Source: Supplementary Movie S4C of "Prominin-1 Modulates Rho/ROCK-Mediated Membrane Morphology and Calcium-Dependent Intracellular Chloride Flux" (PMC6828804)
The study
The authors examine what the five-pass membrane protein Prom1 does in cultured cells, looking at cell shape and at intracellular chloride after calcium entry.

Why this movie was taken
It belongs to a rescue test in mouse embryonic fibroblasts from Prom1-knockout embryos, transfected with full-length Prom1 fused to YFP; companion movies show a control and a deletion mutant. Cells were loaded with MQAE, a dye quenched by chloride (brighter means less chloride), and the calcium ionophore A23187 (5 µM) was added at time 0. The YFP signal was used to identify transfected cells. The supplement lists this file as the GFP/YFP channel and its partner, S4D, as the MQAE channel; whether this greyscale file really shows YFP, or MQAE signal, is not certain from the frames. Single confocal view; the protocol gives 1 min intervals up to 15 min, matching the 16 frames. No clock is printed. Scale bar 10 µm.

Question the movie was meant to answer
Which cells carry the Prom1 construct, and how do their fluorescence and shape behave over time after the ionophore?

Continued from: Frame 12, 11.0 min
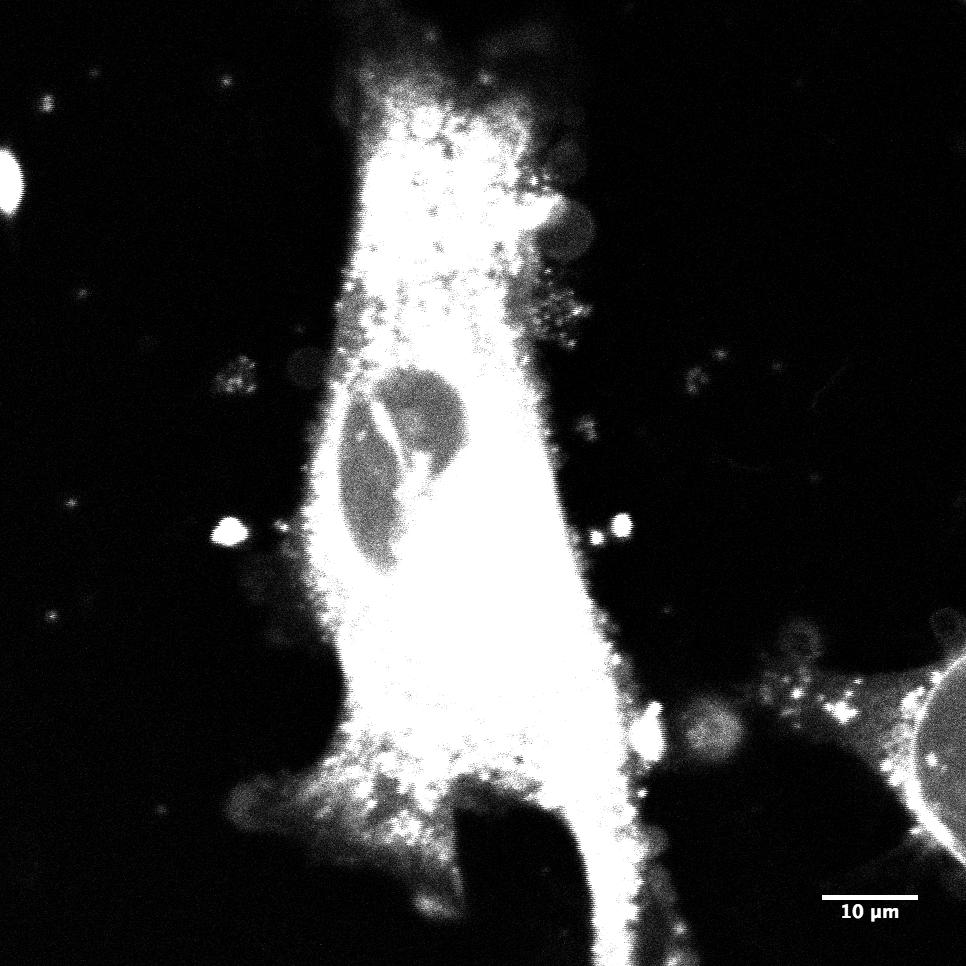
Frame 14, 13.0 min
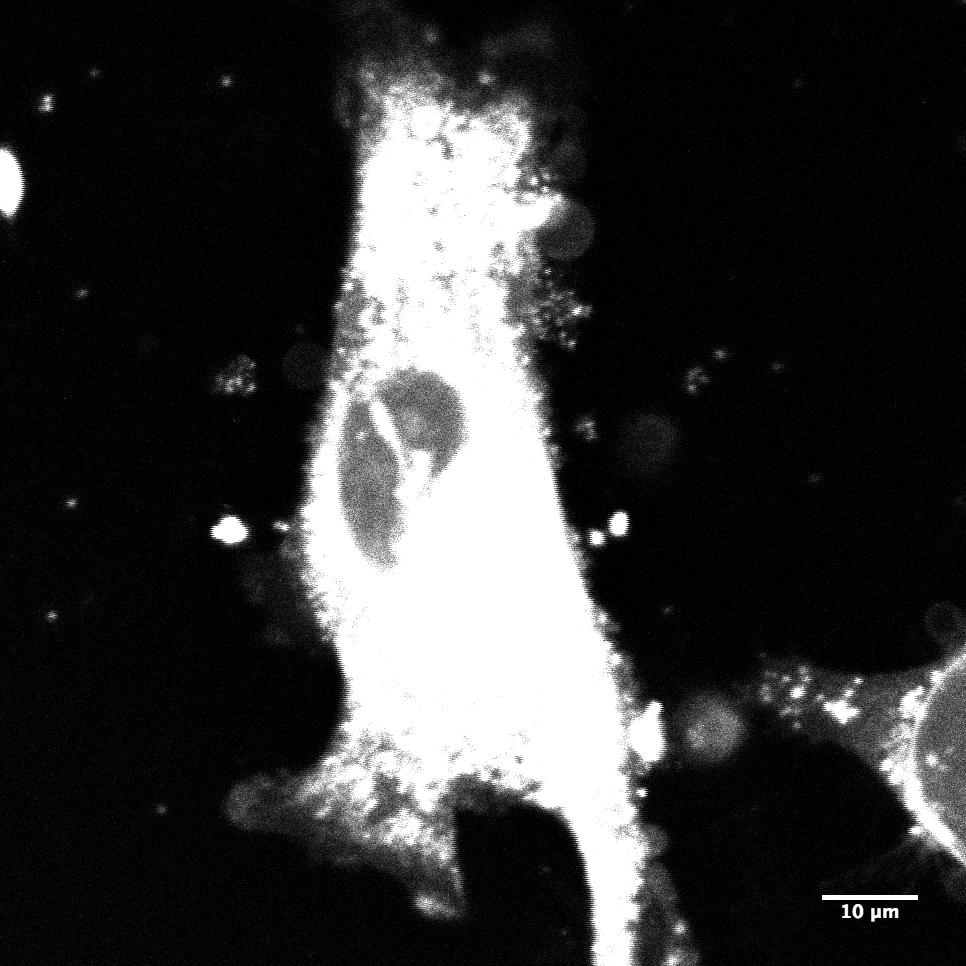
The main fibroblast keeps its spread form at thirteen minutes while its slow bleb near the nuclei widens further, to about 5 µm, and stays against the margin with no loss of brightness inside. The neighbour's small sphere also persists and remains a bleb candidate. Persistence over many minutes suggests that no contractile cortex is rebuilding under these membranes, because in other cells such rebuilding pulls a bleb back in about a minute or two.

The larger sphere beside the neighbour's process was gone by twelve minutes, with no neck or partial retraction seen, as expected of a vesicle drifting through the optical section. By thirteen minutes another faint sphere, about 6 µm across, appears several micrometres from the main fibroblast without visible attachment. It too is probably a floating vesicle, of unknown origin, rather than evidence that calcium triggered shedding.

The main cell's nuclei stay much dimmer than the saturated cytoplasm. A slight further rise at its thin edges is matched by the neighbour and by extracellular particles, so it cannot be credited to chloride. The cytoplasmic response may have levelled off, but clipping prevents that conclusion; sustained ionophore exposure still has not caused visible retraction.

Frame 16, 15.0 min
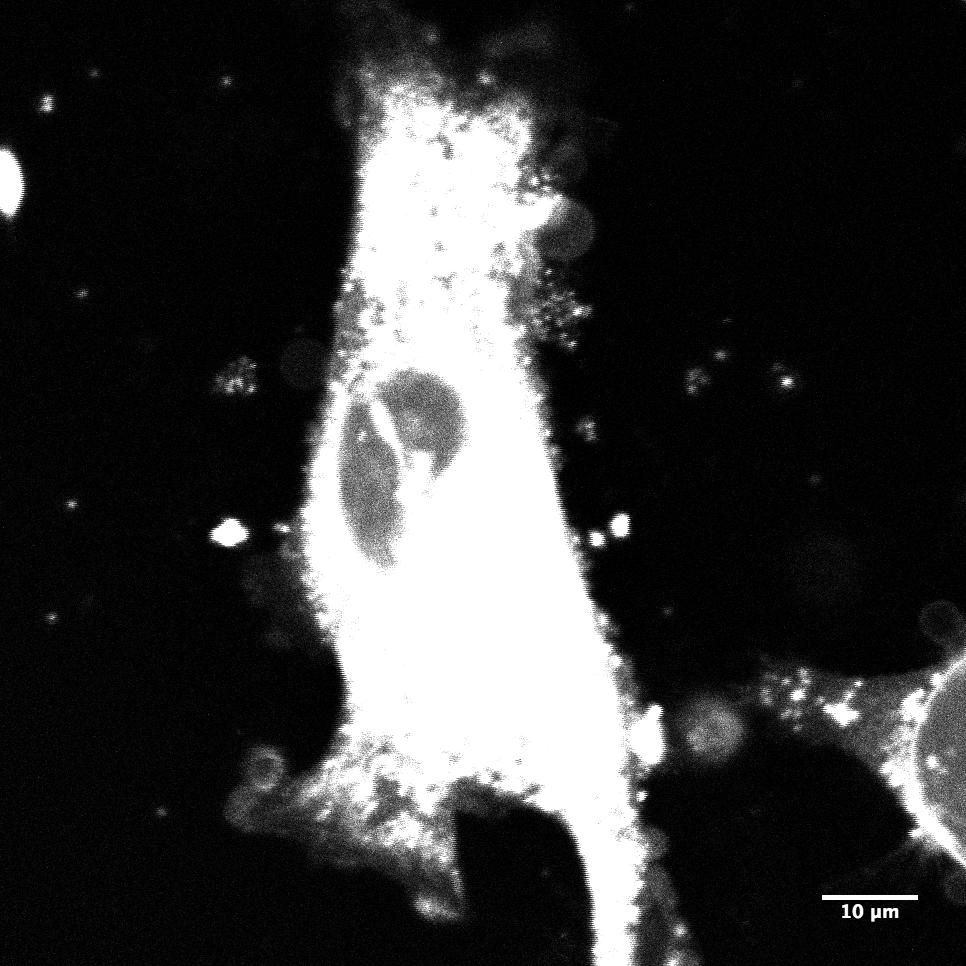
The main fibroblast ends fifteen minutes of ionophore still spread, with a single slow bleb beside its nuclei now about 5.5 µm wide, up from about 5 µm two minutes ago. Its steady growth and fixed position against the margin favour membrane swelling away from the cortex over a passing vesicle. The neighbour's small sphere, about 4 µm, has a clearer rim, as a stable bleb or attached vesicle would.

A rim-bright sphere about 4 µm across appears against the tip of the fibroblast's lower process between fourteen and fifteen minutes. It could be a bleb, but the process beneath keeps its shape and no neck is visible. A membrane vesicle that drifted in is at least as likely, and with this the last frame, retraction cannot be tested. The unattached sphere seen at thirteen minutes is gone from its place; others lie successively farther off, consistent with one vesicle drifting away.

The cytoplasm fills only a few remaining dark gaps, and small rises in the nuclei, the neighbour and particles outside the cells accompany this, so little of it need be chloride. The companion YFP channel shows the main cell as the stronger Prom1-YFP carrier and gives the neighbour a weaker signal. MQAE brightness alone does not identify carriers, and clipping leaves the size of the chloride response unproven.

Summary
A23187 carries calcium into Prom1-knockout fibroblasts to test whether Prom1-YFP restores a chloride response. Calcium-activated channels could let chloride leave, and MQAE would then brighten. Companion movies indicate that this greyscale file is the MQAE channel and its partner S4D the YFP channel, the reverse of the listing.

The main fibroblast dimmed by 1 min as focus dropped toward the coverslip. Cells, particles and background then doubled together by 2 min, so that recovery was not a chloride response. At 3 min focus rose into the cell body, and until 5 min particles and the neighbour brightened too. From 5 to 9 min only the main cell's thick cytoplasm rose clearly, by at least a third over the four minutes where it could be measured, while nuclei, neighbour, particles and YFP changed little. The measurable rise then nearly stopped; small gains after 11 min were shared with the surroundings.

The cell never retracted, so its adhesions and cytoskeleton held for 15 min. One marginal bleb appeared by 5 min and swelled steadily to the end.

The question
The movie answers this partly. Shape is clear: comparing 0, 7 and 15 min, the main fibroblast keeps its waist and processes, with only local spheres at its margin. Fluorescence is clear in direction: MQAE rises in its cytoplasm, as falling chloride would make it do, but early focus changes and later clipping hide the true size and time course.

This channel does not show which cells carry Prom1-YFP. The partner channel does: the main fibroblast is the stronger carrier, and the neighbour has a weaker signal, about two fifths as bright, which could be low expression or background. YFP stays nearly constant from 3 to 15 min, so the MQAE rise is not a change in construct or thickness. The greyscale control and mutant movies also brighten after ionophore, including cells without visible label. A rescue by Prom1 therefore cannot be read from this cell; it needs unsaturated, focus-matched comparison of many cells.

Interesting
First, the cytoplasm brightens much more than the nuclei. A chloride fall should equilibrate through nuclear pores, so MQAE may be concentrated in organelles or bound, or may redistribute. I am confident of the pattern, not the cause. Unsaturated imaging with organelle markers and chloride calibration would test it.

Second, the sphere beside the main nuclei widens steadily from about 2.7 µm at 5 min to 3.4 µm at 7 min and 5.5 µm at 15 min, and faint YFP-channel signal fills it too. It is probably a slowly swelling bleb whose contents come from the cell. Calcium entry enlarges blebs in other cells (PMC7817837), but ten minutes of growth is far slower than pressure-driven inflation, which suggests weakened membrane–cortex attachment or osmotic swelling. Confidence in growth is high, in mechanism low. Membrane and actin labels, with and without myosin inhibition or external calcium, would test this.

Third, the neighbour develops a small rim-bright sphere on its margin after 7 min, while the large sphere at the main cell's upper margin, present from the start, never changes size. Only the later spheres are candidates for calcium effects. Imaging for several minutes before ionophore, and with vehicle alone, would show whether they form without calcium entry.

